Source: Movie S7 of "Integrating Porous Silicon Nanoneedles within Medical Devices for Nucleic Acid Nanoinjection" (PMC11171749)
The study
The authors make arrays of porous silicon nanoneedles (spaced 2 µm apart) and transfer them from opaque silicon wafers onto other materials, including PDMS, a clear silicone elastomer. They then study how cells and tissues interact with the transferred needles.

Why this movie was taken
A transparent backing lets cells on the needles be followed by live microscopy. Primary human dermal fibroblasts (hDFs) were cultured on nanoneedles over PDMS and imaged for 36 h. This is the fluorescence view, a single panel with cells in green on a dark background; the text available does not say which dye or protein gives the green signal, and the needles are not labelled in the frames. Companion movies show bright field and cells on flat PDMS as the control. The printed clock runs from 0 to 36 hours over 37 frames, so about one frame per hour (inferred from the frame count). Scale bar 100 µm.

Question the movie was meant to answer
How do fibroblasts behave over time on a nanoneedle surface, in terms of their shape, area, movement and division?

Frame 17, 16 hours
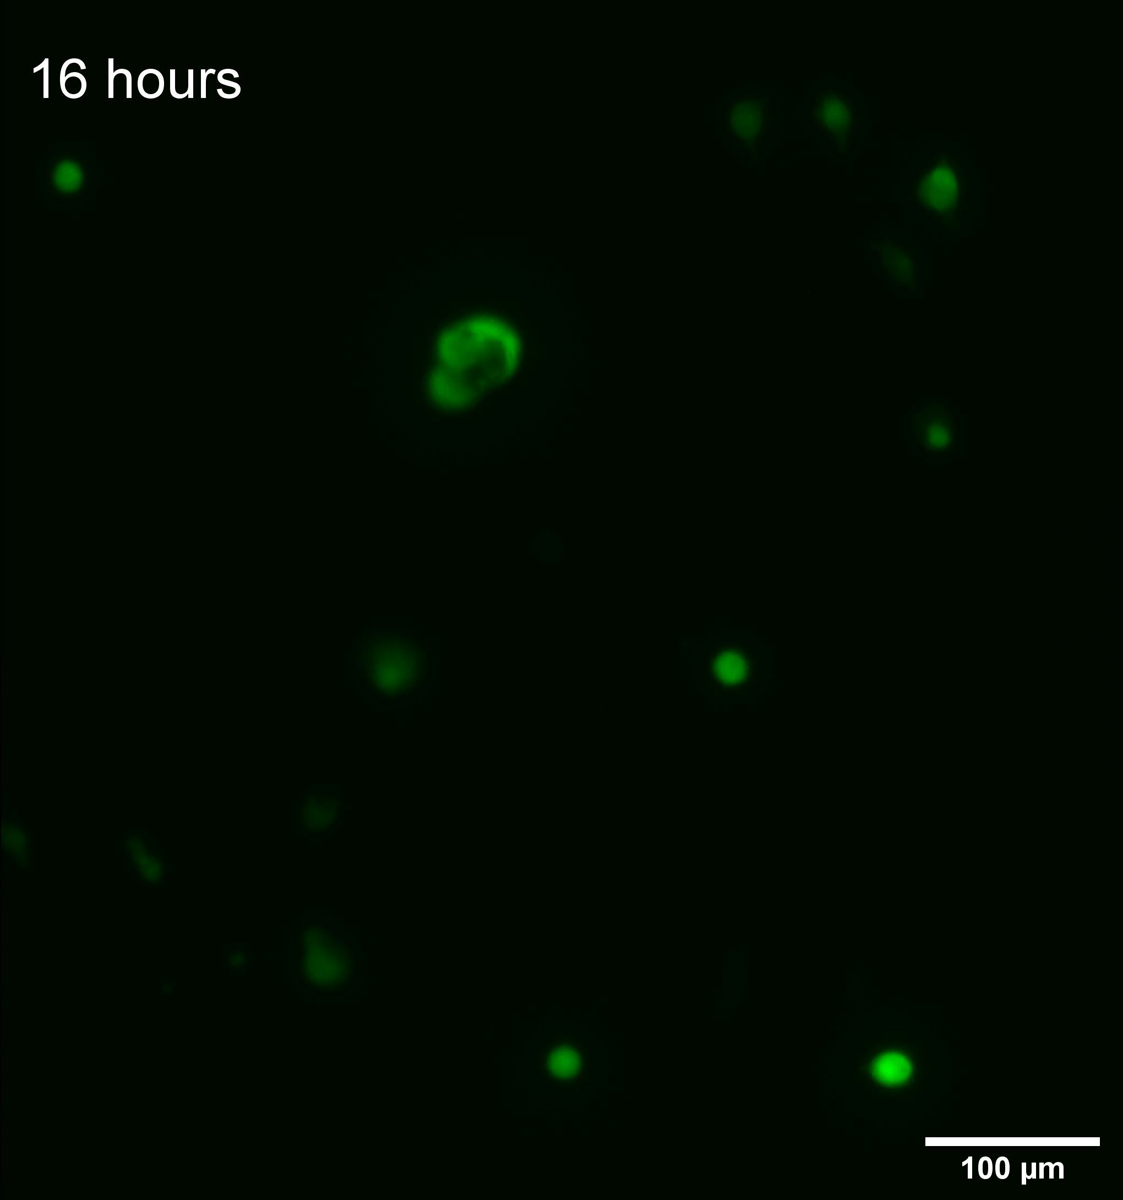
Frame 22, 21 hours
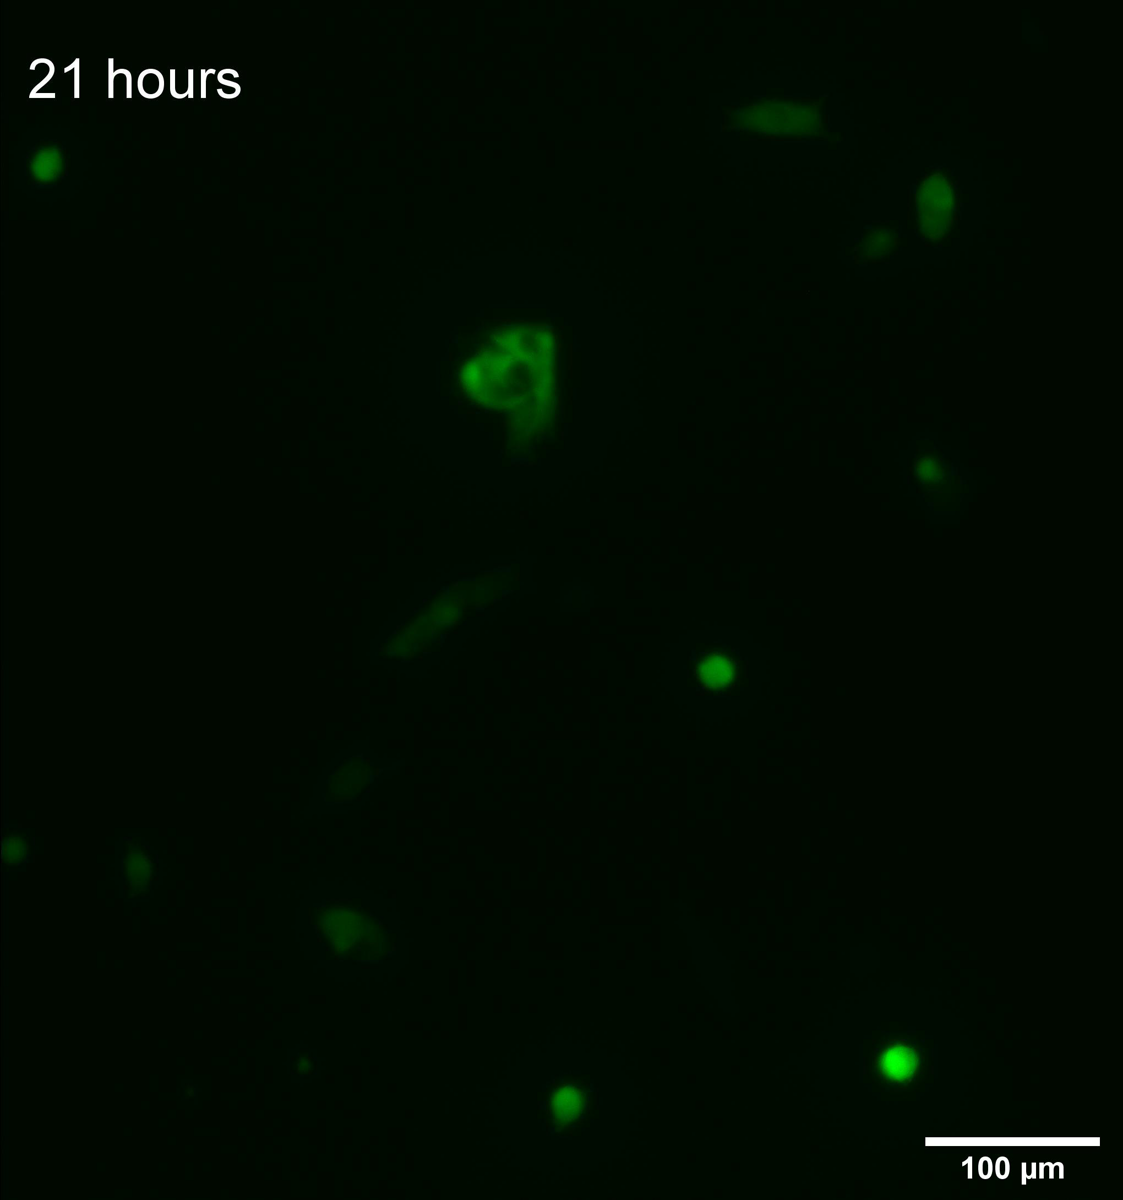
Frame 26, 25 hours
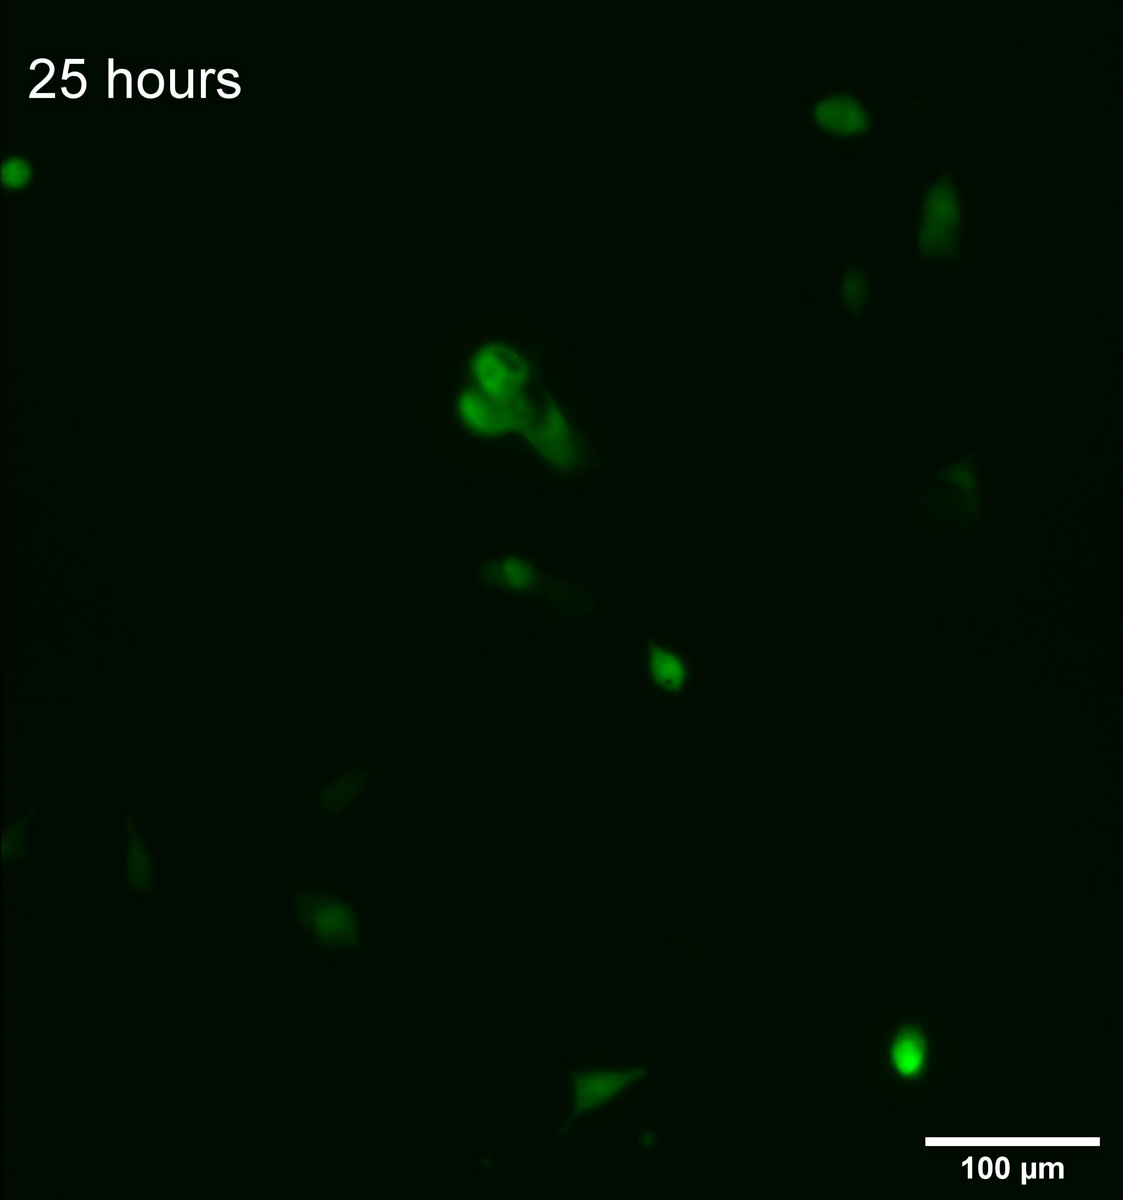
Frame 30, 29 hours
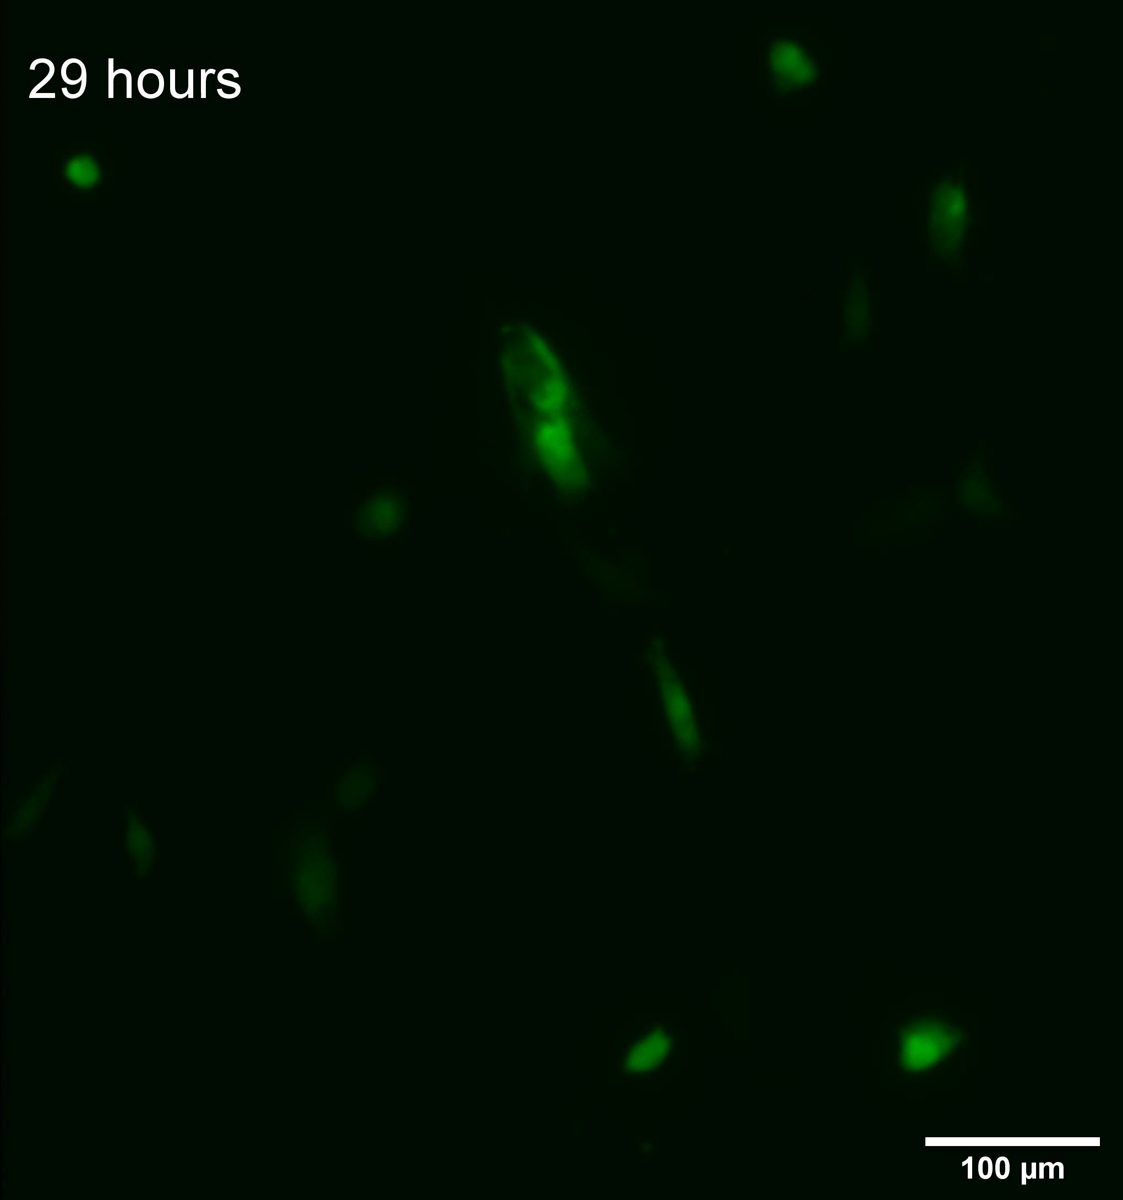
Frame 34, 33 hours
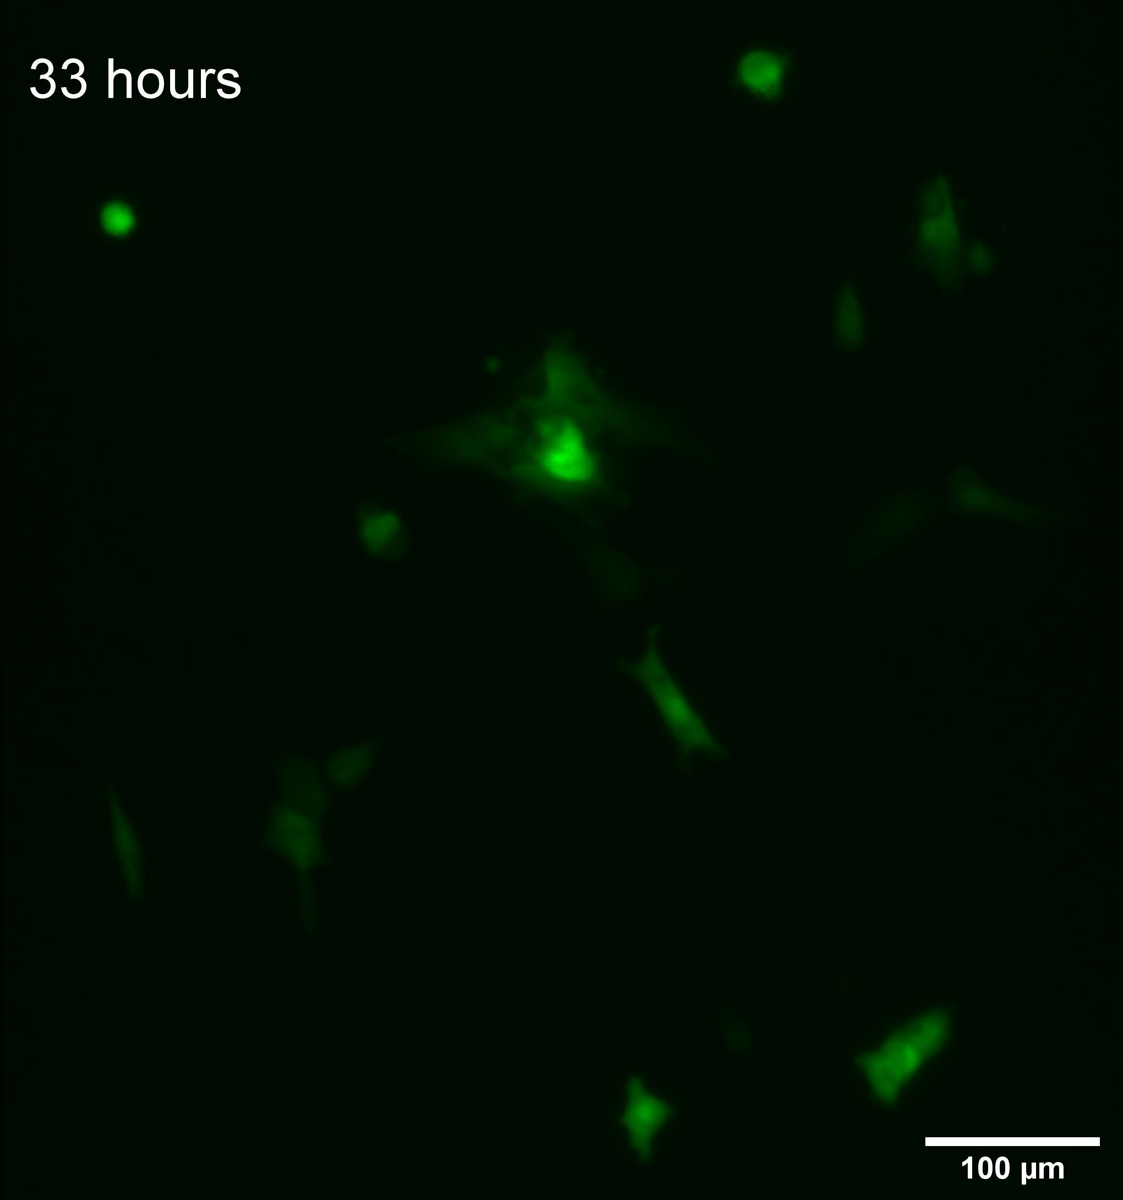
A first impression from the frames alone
The population shifts toward spreading after about a day on the needles. Frames: for about 20 h most cells alternate between brief extension and rounding. From about 21 to 29 h several unconnected cells re-spread and stay longer in elongated states; my notes put the median aspect ratio at 1.2-1.6 until 23 h and about 1.7-2.1 afterwards. Established: porous silicon dissolves in aqueous medium over hours to days, and fibroblasts deposit their own fibronectin. Inference: the needle bed may itself change, by blunting, softening or gaining matrix, until grips hold. The movie would then record a changing surface rather than a fixed topography. Slow recovery from seeding is the main rival.

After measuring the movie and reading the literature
Skin cells on nanoneedles become longer later on
In one filmed field, 10 of 13 tracked skin fibroblasts on dissolving silicon needles were clearly longer in hours 27-36 than in hours 4-21, each at its own time, and the movies do not show whether the needles or the cells themselves caused it.

The cause cannot be tested here: there is no second needle field, no non-degrading needle control and no matrix stain.

What is seen is a net late elongation. Of 13 fibroblasts tracked in both windows on the needles, 10 were clearly longer at 27-36 h than at 4-21 h, two were unchanged and one was shorter; area rose in 12. The frame median goes from about 1.3 to 1.9, in all eight segmentation settings. On flat PDMS the same late comparison gives 6 of 13 up and 7 of 13 clearly down, while the test does pick up that field's early spreading, 7 of 7.

Two parts of the story did not hold. The cells do not shift together: onsets found in 10 cells run from 10 to 32 h, and only 3 lie in the reader's 21-29 h window. The median steps up at about 28 h because individual changes accumulate. Also, the frame medians suggest that cells first round up, but per cell this is not significant (5 of 14 clearly down, p=0.27), so I withdraw it.

Is the bed changing? The authors' SEM says so: damage from 8 h, only bases at 24 h, nothing at 72 h. If cells sat on the needles for the 12 h between transfection and imaging, which is likely but not spelled out, the late windows fall after the bases-only stage. In bright field the 1.94 um needle lattice can be detected, and is absent on flat PDMS. In the upper field it lasts to the end as median aspect ratio rises. Lattice contrast does not report needle height. Under single cells the lattice is clear late in only three, two elongating and one round. In the lower field the lattice fades at 28 h as cells elongate, but an earlier fade at 22 h reversed and the cracks blur too, so focus is a large confound.

Surface blunting, secreted matrix, recovery from transfection, and slow adaptation all remain possible; the scattered onsets slightly favour cell-by-cell recovery. The control is imperfect, starting from freshly seeded clumps with an unstated GFP source.

The paper already says that cells progressively spread and needles progressively degrade, and shows this field in Figure 5g; its shape data are pooled over time, and Figures S25 and S26 show only method examples. Fibroblasts on non-degrading nanowires also extend longer protrusions over time. What is left is a modest timing detail from one field.

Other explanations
1. Slow recovery from seeding or adaptation. For: scattered onsets, end state spread. I no longer argue against it from a dip, because the per-cell dip test failed (p=0.27). 
2. Recovery from mRNA transfection. For: Methods state transfection from nanoneedles 12 h before imaging. Against: no stress readout. The flat cells start round and clumped and their GFP source is not stated, so the control is not matched.
3. Secreted matrix: compatible, no stain.
4. Environment (temperature, CO2, light): flat cells spread over the same clock hours, but it is not stated that they were imaged together.
5. Segmentation, display or focus artefact: unlikely for AR, possible for part of the area gain.
6. Local dissolution in the lower field: lattice drops from 12-16 to about 5 at 28 h as cells elongate, but a similar drop at 22 h reversed by 24 h and the cracks blur too, so focus or tilt explains much of it. Under 4 lower-field cells lattice falls from 10-20 to about 5-7, with the same confound.
7. Chance in one field: reduced by the paired test, not removed.

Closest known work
Nearest: PMC11171749 (source, opened): already states progressive spreading and progressive needle degradation. Left as new: only the per-cell timing (10 of 13 elongate, onsets 10-32 h) and the persisting bright-field lattice, in one field.
PMC4686997 (opened in passages): fibroblasts on sparse non-degrading GaP nanowires extend longer and longer protrusions in time-lapse. Same direction without dissolution; different cells, material and density.
PMC4282547 (opened in passages): fibroblasts on GaP nanowires, low motility and failed division, filmed after 24 h adhesion; no late elongation found in passages read.
PMC6606440 (opened in passages): porous silicon nanoneedles with hMSCs; needles degraded by 24 h and array-like caveolin/clathrin pattern gone. Endocytosis, not spreading.
PMC12918721 (opened in passages): caveolin-1-null cells spread slower in the first 2 h, equal by 24 h. Different cause and time scale.

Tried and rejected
Rejected: an initial dip (5 of 14 cells down by 0.3, 6 of 14 up, p=0.27). Rejected: a synchronous step at 21-29 h (3 of 10 onsets in that window). Rejected: display-level change as cause of low AR. Rejected: lattice strength as a clock of needle loss; its correlation with AR (rho -0.41, 4-36 h) is weaker than that of background texture (-0.60), and lattice tracks that texture at 0.81, so focus confounds it. Rejected: lower-field lattice loss as dissolution. Per-cell lattice test weak: only 3 of 13 cells readable late. Searches for a matching time course found none. Not done: blinded bright-field count, hand-proofed tracks.

